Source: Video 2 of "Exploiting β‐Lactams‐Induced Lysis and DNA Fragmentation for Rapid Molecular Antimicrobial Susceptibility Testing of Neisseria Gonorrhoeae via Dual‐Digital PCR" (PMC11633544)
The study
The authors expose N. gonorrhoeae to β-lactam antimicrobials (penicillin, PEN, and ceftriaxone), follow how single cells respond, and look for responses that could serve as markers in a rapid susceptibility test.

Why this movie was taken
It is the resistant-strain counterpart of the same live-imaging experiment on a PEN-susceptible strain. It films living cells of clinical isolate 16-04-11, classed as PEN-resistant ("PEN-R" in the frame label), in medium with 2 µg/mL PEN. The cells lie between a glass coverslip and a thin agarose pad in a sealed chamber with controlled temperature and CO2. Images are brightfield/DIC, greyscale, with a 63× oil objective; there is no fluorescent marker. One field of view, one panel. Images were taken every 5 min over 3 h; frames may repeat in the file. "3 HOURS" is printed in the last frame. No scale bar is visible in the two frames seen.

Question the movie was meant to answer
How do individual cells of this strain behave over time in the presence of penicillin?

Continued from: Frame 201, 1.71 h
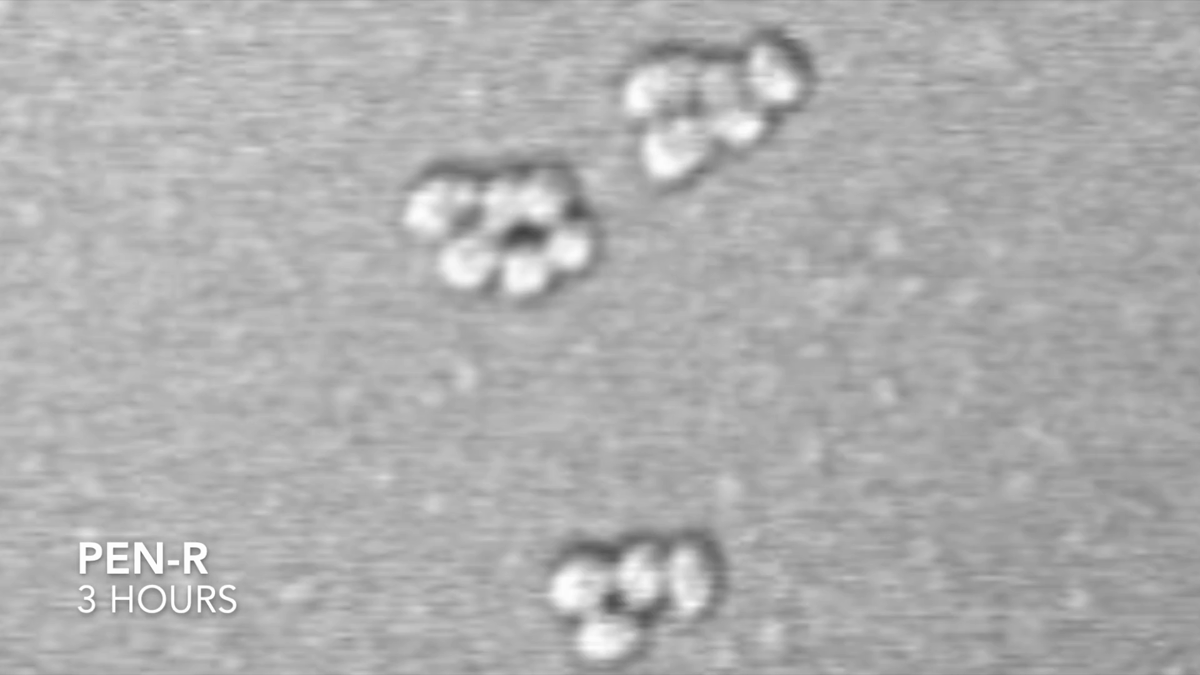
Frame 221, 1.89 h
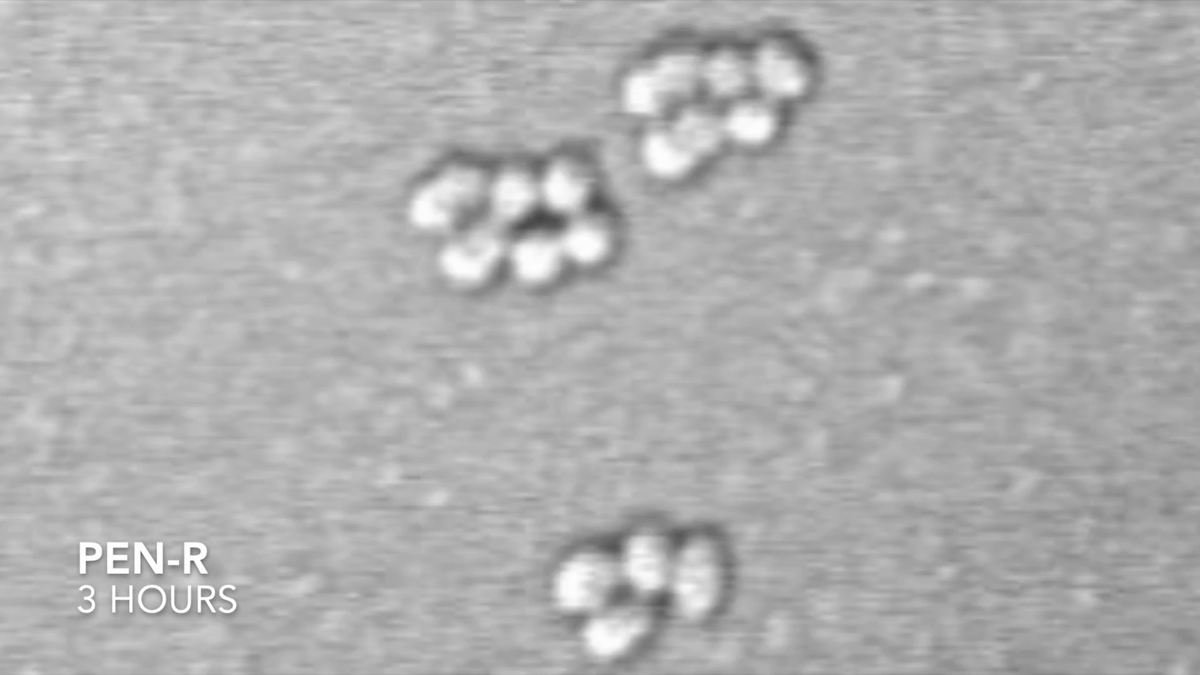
The zigzag lineage now enters a third visible round of division in penicillin, counting the notch that was already present at the start. Its inner cell's dim and bright lobes round up and move apart, confirming the earlier suspected furrow and further weakening the bleb reading. The two cells at one end of the cluster lengthen, then develop waists by about 113 minutes. These furrows come roughly 40 to 45 minutes after the lineage's last ones, so septal crosslinking is probably not being progressively exhausted by the drug. Some new lobes look dimmer than their sisters, but their outlines are intact, and tilt or uneven focus is likelier than leakage.

In the tetrad's lineage, the broad daughter's shallow cleft deepens until two round cells stand apart, consistent with septal completion and splitting. The central gap widens, while the two lagging sisters broaden and may be starting to notch.

The former oval's four cells mostly enlarge and lengthen without a convincing new furrow, as expected for the latest lineage to divide. No cell visibly lyses.

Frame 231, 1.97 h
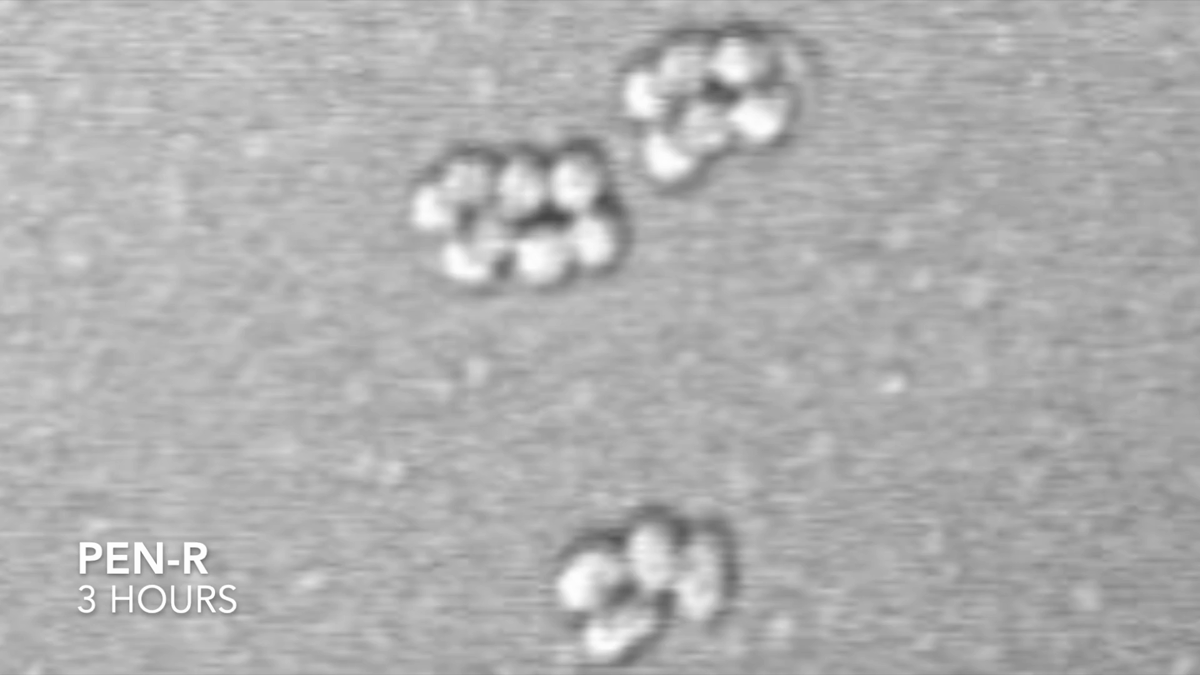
The zigzag lineage probably loses its first cell to lysis. The cell at the end opposite the newly waisted pair was refractile at 1.91 h and not visibly swollen, but by the next image only a faint curved outline remains in its place. Such abrupt contrast loss fits wall rupture and cytoplasmic leakage, perhaps where penicillin let wall cutting outrun synthesis in that cell. It resembles the abrupt lysis filmed in the penicillin-treated susceptible strain of the same study, where a pair turns into pale outlines between two images. Spontaneous autolysis remains possible: in the study's untreated susceptible culture a cell also becomes a ghost, though that one balloons first. Detachment out of focus cannot yet be excluded. The neighbours stay bright and shift around a newly opened gap, so the failure is local.

The tetrad's two lagging sisters complete visible furrows, one separating into clear lobes and the other into a bright and a dim lobe. All four daughters have now divided again, making eight lobes. In the former oval's lineage, one elongated cell gains a faint waist, probably its next septum. Resistance therefore sustains population growth here even though an individual cell may die.

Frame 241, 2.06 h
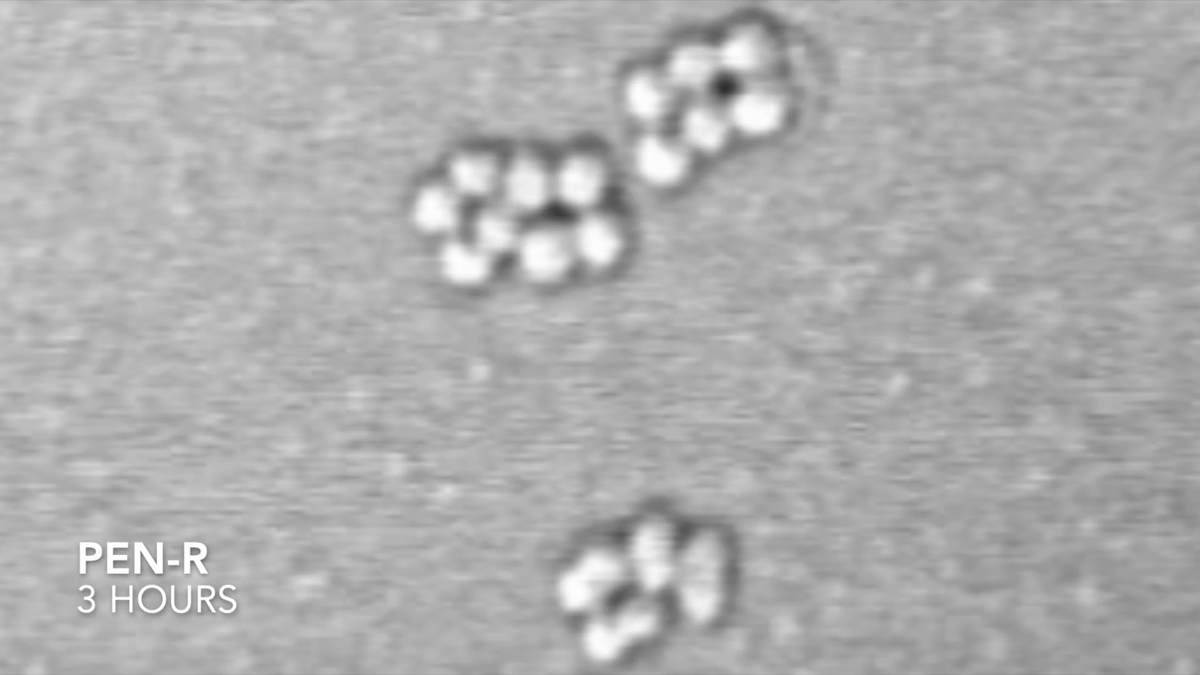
The former oval's lineage moves into its third visible round of division in penicillin, so all three lineages are now cycling repeatedly. Its lowest cell, an elongated oval five minutes ago, has pinched into two lobes, and the neighbour beside it gains a shallow notch. The other two stay long, with at most a faint waist, and are probably still in preseptal growth. This furrowing comes roughly 40 minutes after the lineage's previous round, so septal crosslinking by the PBPs shows no sign of slowing.

In the tetrad's lineage, all eight daughters are now round and separately outlined, consistent with septal completion and splitting. The dim lobes there and in the zigzag regain contrast, which supports focus or tilt over leakage.

The zigzag's missing cell does not recover. Only a faint curved outline persists beside its six bright relatives, which favours a lysed ghost over a cell briefly out of focus. No further cell is lost, so the failure stays isolated.

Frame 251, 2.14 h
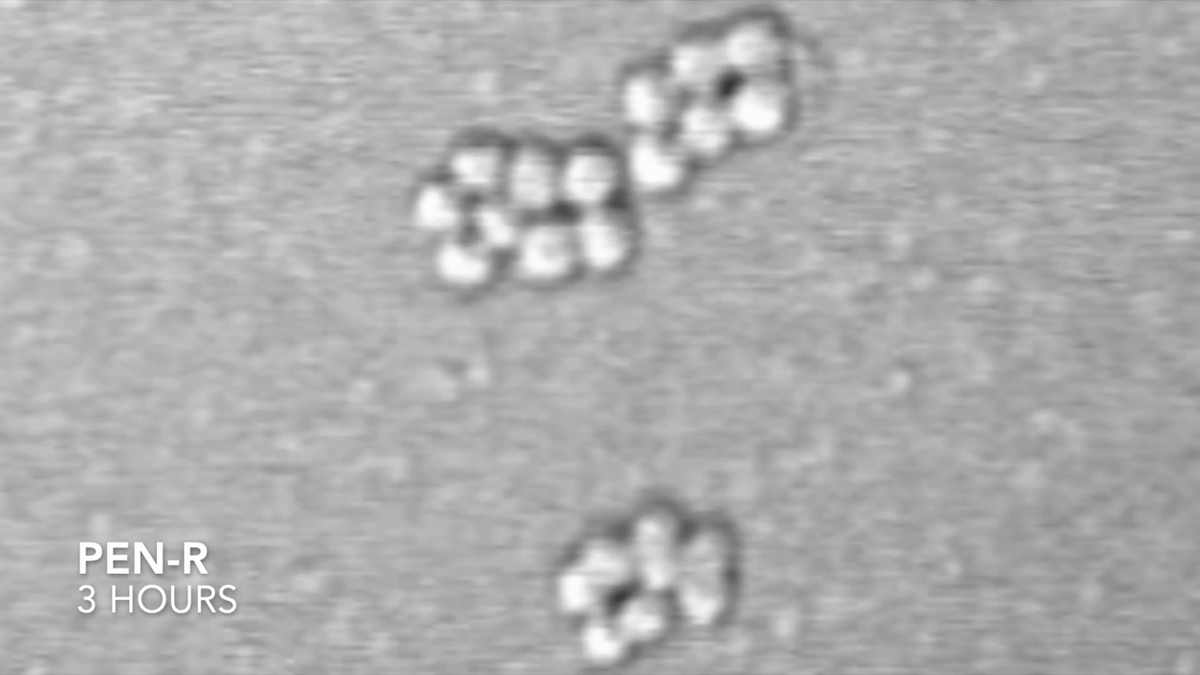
The former oval's lineage carries its third visible round of division further in penicillin. The two lobes of its lowest cell move apart as their septum probably finishes and splits, and the notch in the neighbour deepens slightly. The two long cells, which had at most a faint waist, now narrow near their middles into upper and lower lobes, most clearly in the inner one. This supports the reading of their length as preseptal growth rather than filamentation. All four cells are therefore furrowing or just past it, so septal crosslinking continues throughout this lineage.

The tetrad's eight daughters form no convincing new furrow and mainly spread apart, with gaps opening at one end, consistent with continued septal splitting. The cluster's footprint widens by about 6%, against nearly 9% in each of the two preceding five-minute steps, and the cells themselves do not measurably enlarge. Growth may be easing here, although one step could be noise. The cluster now lies almost against the zigzag.

The zigzag's six remaining cells stay refractile and change little. The lost cell's faint outline persists without recovering, as expected of a lysed ghost, and no other cell is lost.

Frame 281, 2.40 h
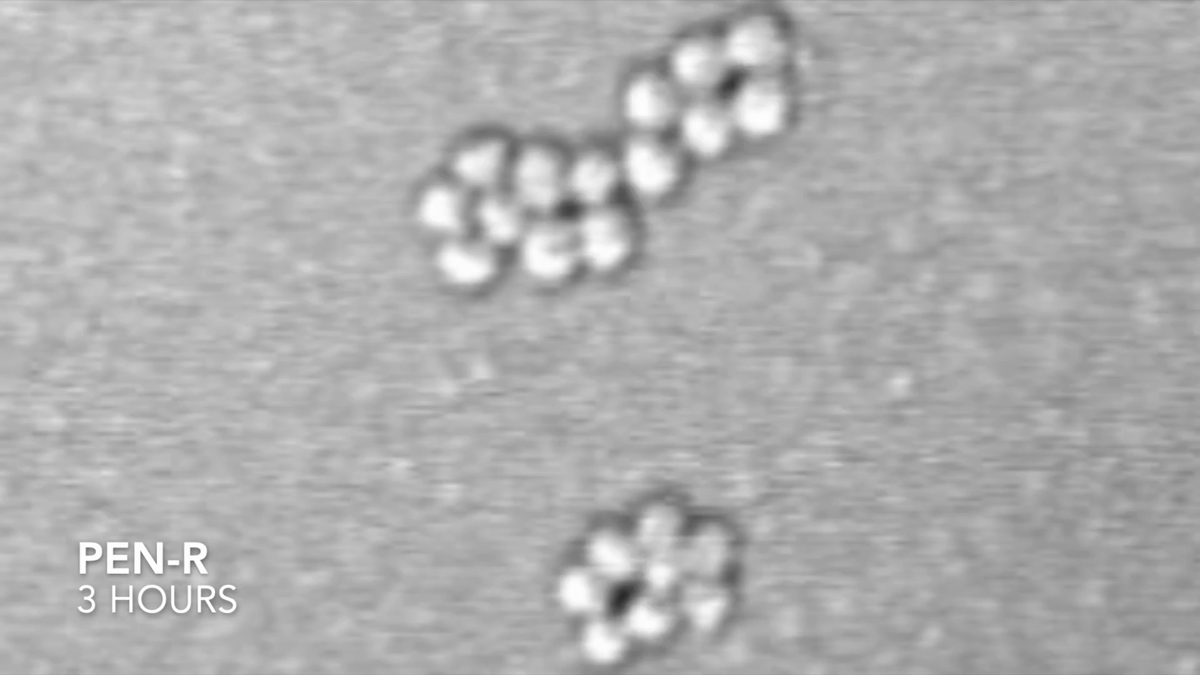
The former oval's lineage completes its third visible round of furrowing in penicillin, going from four cells to eight lobes. The notched cell splits into two distinct lobes by about 2.23 h, and the two long cells resolve into upper and lower lobes that become clearer by 2.40 h. Septal crosslinking therefore still works in all four cells. The lobes ring a dark central gap, probably because they push apart while small contacts hold them.

The other two lineages change much less. The tetrad's eight cells barely expand, its footprint rising only about 2% in 15 minutes, and form no convincing new furrow, although its earliest daughters divided about 45 minutes ago, close to the earlier spacing between rounds. Growth may be slowing here through accumulating drug damage or local crowding and nutrient limits, or the next round may simply be late. The tetrad cell nearest the zigzag loses about 30% of its refractile area between 2.23 and 2.40 h but is not yet a ghost. Its neighbours dim briefly at 2.31 h and then recover, whereas it does not, so real shrinkage or early leakage is likelier than focus.

The zigzag's six cells look rounder without dividing. The lost cell's outline has weakened but remains visible and does not recover. No further cell lyses.

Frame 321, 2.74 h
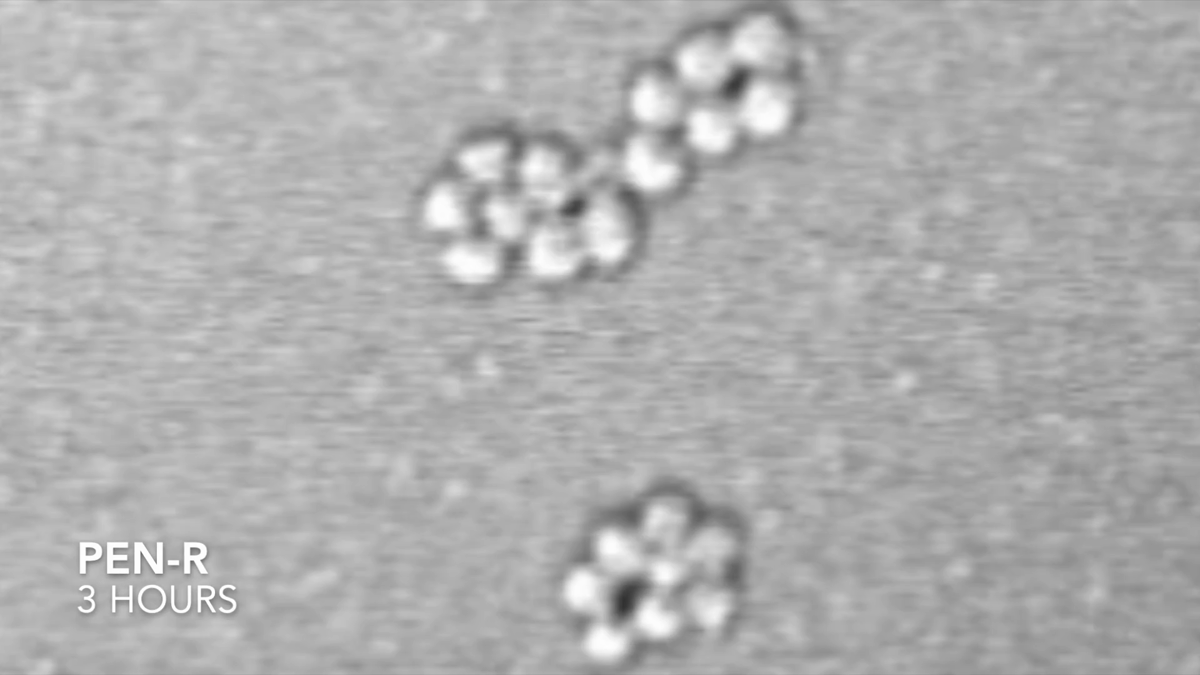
The tetrad's lineage probably loses its first cell to lysis. The cell nearest the zigzag, already small at 2.40 h, is still refractile at 2.46 h. By 2.51 h only a pale ghost remains, and it does not recover. It shrank before wall or membrane failure, so this loss was more gradual than the abrupt one in the zigzag. Its neighbours stay refractile, and the one below it lengthens slightly, so the failure is again local.

The remaining 21 cells or lobes barely grow, and none forms a convincing new furrow. The tetrad's and zigzag's lineages are now about 45 to 60 minutes past their last divisions, at or beyond their earlier spacing, which strengthens the reading of a slowdown. The former oval's lobes divided later and may not be due yet. Accumulated PBP acylation could explain both slowing and lysis, but neither is specific to the drug: the untreated susceptible culture filmed for the same study also loses a cell to autolysis and scarcely expands over its last 40 minutes. Worsening conditions in the sealed chamber are therefore a strong alternative, since gonococci undergo autolysis on entering stationary phase (PMC11798529). An untreated culture of this same isolate would be needed to separate these.

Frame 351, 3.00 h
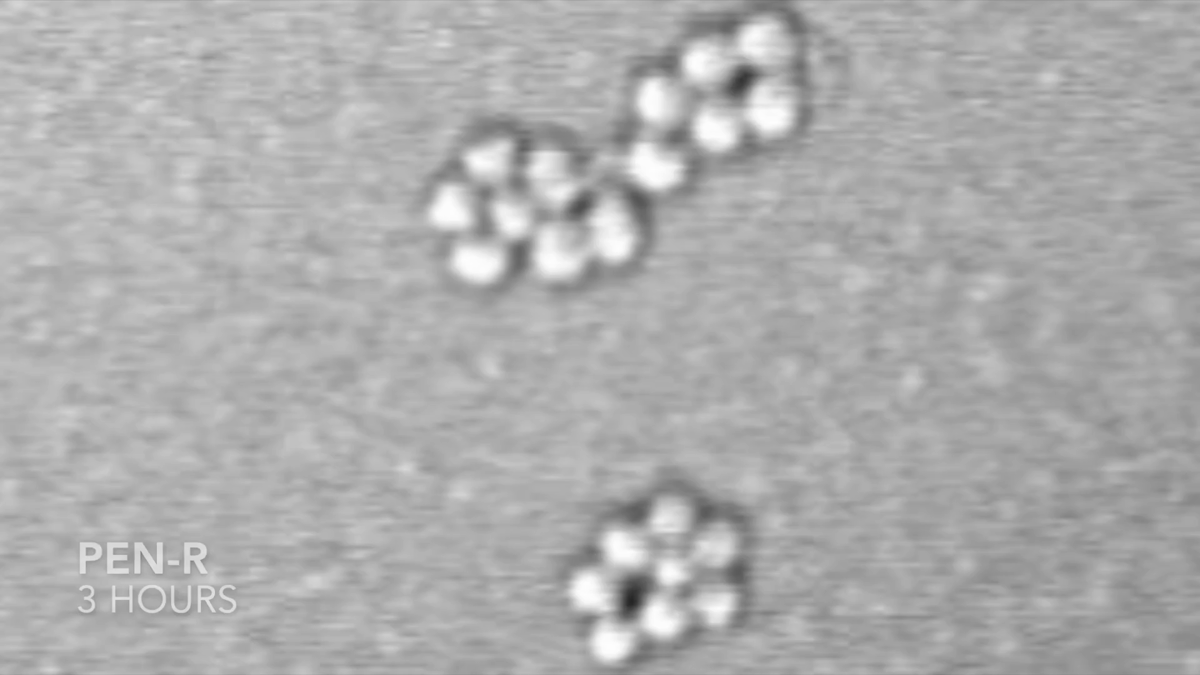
The population holds at 21 refractile cells or lobes, with no new lysis and no convincing completed division. The most likely candidate for a next round is the elongated cell beside the tetrad lineage's ghost. It sometimes shows a faint waist between an upper and a lower lobe, but the waist varies from image to image, so a real septum is unproven. The former oval's eight lobes keep their ring around the central gap without clear growth, and the tetrad's footprint is flat. All three lineages are therefore pausing together although they last divided at different times. This points to a shared cause, such as chamber conditions or accumulated drug, rather than each lineage being between rounds. Both lost cells remain faint, unrecovered ghosts, which fits lysis rather than a passing focus change.

Over the movie, three starting cells or pairs passed through repeated rounds of furrowing in penicillin and lost only two cells. Septal PBP function is therefore probably sufficient for proliferation. The mechanism remains unknown, and without an untreated culture of this isolate, drug-related losses cannot be separated from spontaneous autolysis.

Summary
*N. gonorrhoeae* grows by widening, building a peptidoglycan septum crosslinked by PBPs, and splitting it into daughters, usually along alternating planes. Penicillin blocks those PBPs, yet here two single cells and one diplococcus keep dividing. The notched cell becomes a pair by about 0.34 h, and the oval cell by 0.60 h. The original diplococcus forms a tetrad by 0.94 h, the notched cell's pair a zigzag of four by 1.20 h, and the oval's pair four cells by about 1.7 h. Furrows recur roughly every 40 to 50 minutes, and refractile cell area doubles about once an hour over the first 2 h. The tetrad lineage reaches eight lobes by 1.97 h and the oval's lineage eight by 2.40 h. Two cells probably lyse, one in the zigzag at about 1.97 h and one in the tetrad lineage at about 2.5 h. Growth of the tetrad and zigzag lineages flattens from a little after 2.0 h, before the second loss. After it, 21 refractile cells or lobes remain, with little growth and no convincing new division.

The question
The movie answers clearly that most cells of this isolate keep growing, furrowing and separating in 2 µg/mL penicillin for at least the first two hours; the authors describe its growth as normal. The frames at 0.00, 1.03, 1.54 and 2.06 h show all three lineages multiplying. Furrows formed inside daughters born during the movie show division beyond rounds already under way. The contrast with the susceptible strain in the companion movie is strong: its few cells do not multiply in the same dose, and several lyse. Surviving cells here show no persistent swelling, blebbing or filamentation. Responses are not uniform: one ghost is visible at 2.06 h and two at 3.00 h, when proliferation has also stalled. The movie only partly answers how penicillin affects these cells, because it shows one small field without an untreated culture of this isolate and cannot identify the resistance mechanism.

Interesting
1. Isolated lysis: two cells become ghosts while attached relatives survive, one abruptly and one after losing about 30% of its refractile area over 10 minutes. This could reflect cell-to-cell differences in PBP function, efflux or autolysin activity, or spontaneous autolysis, which the study's untreated susceptible culture also shows, though in a cell that balloons first. Lysis is probable and its cause unknown. Untreated controls of this isolate, a penicillin dose series, a membrane-integrity dye and autolysin mutants would help.

2. Late slowdown: growth flattens from just after 2.0 h in two lineages and from about 2.4 h in the third, although they last divided at different times. I am fairly sure of the pause, since every image is distinct and evenly spaced. The untreated susceptible culture also scarcely expands over its last 40 minutes, so chamber conditions, nutrient loss or crowding are at least as likely as accumulated PBP acylation. Longer imaging, flow with fresh medium and no-drug controls of this isolate would separate these.

3. Geometry and timing: sisters often furrow within 5 to 10 minutes of each other, while daughters stay clustered around central gaps. Inherited cycle timing and delayed septal splitting could explain this; loss of AmiC or LtgC is known to block daughter separation in gonococci (PMC6164560). I am fairly sure of the pattern, less of the mechanism. FtsZ imaging, fluorescent D-amino acid labelling and *amiC* or *ltgC* mutants, with and without penicillin, would test it.

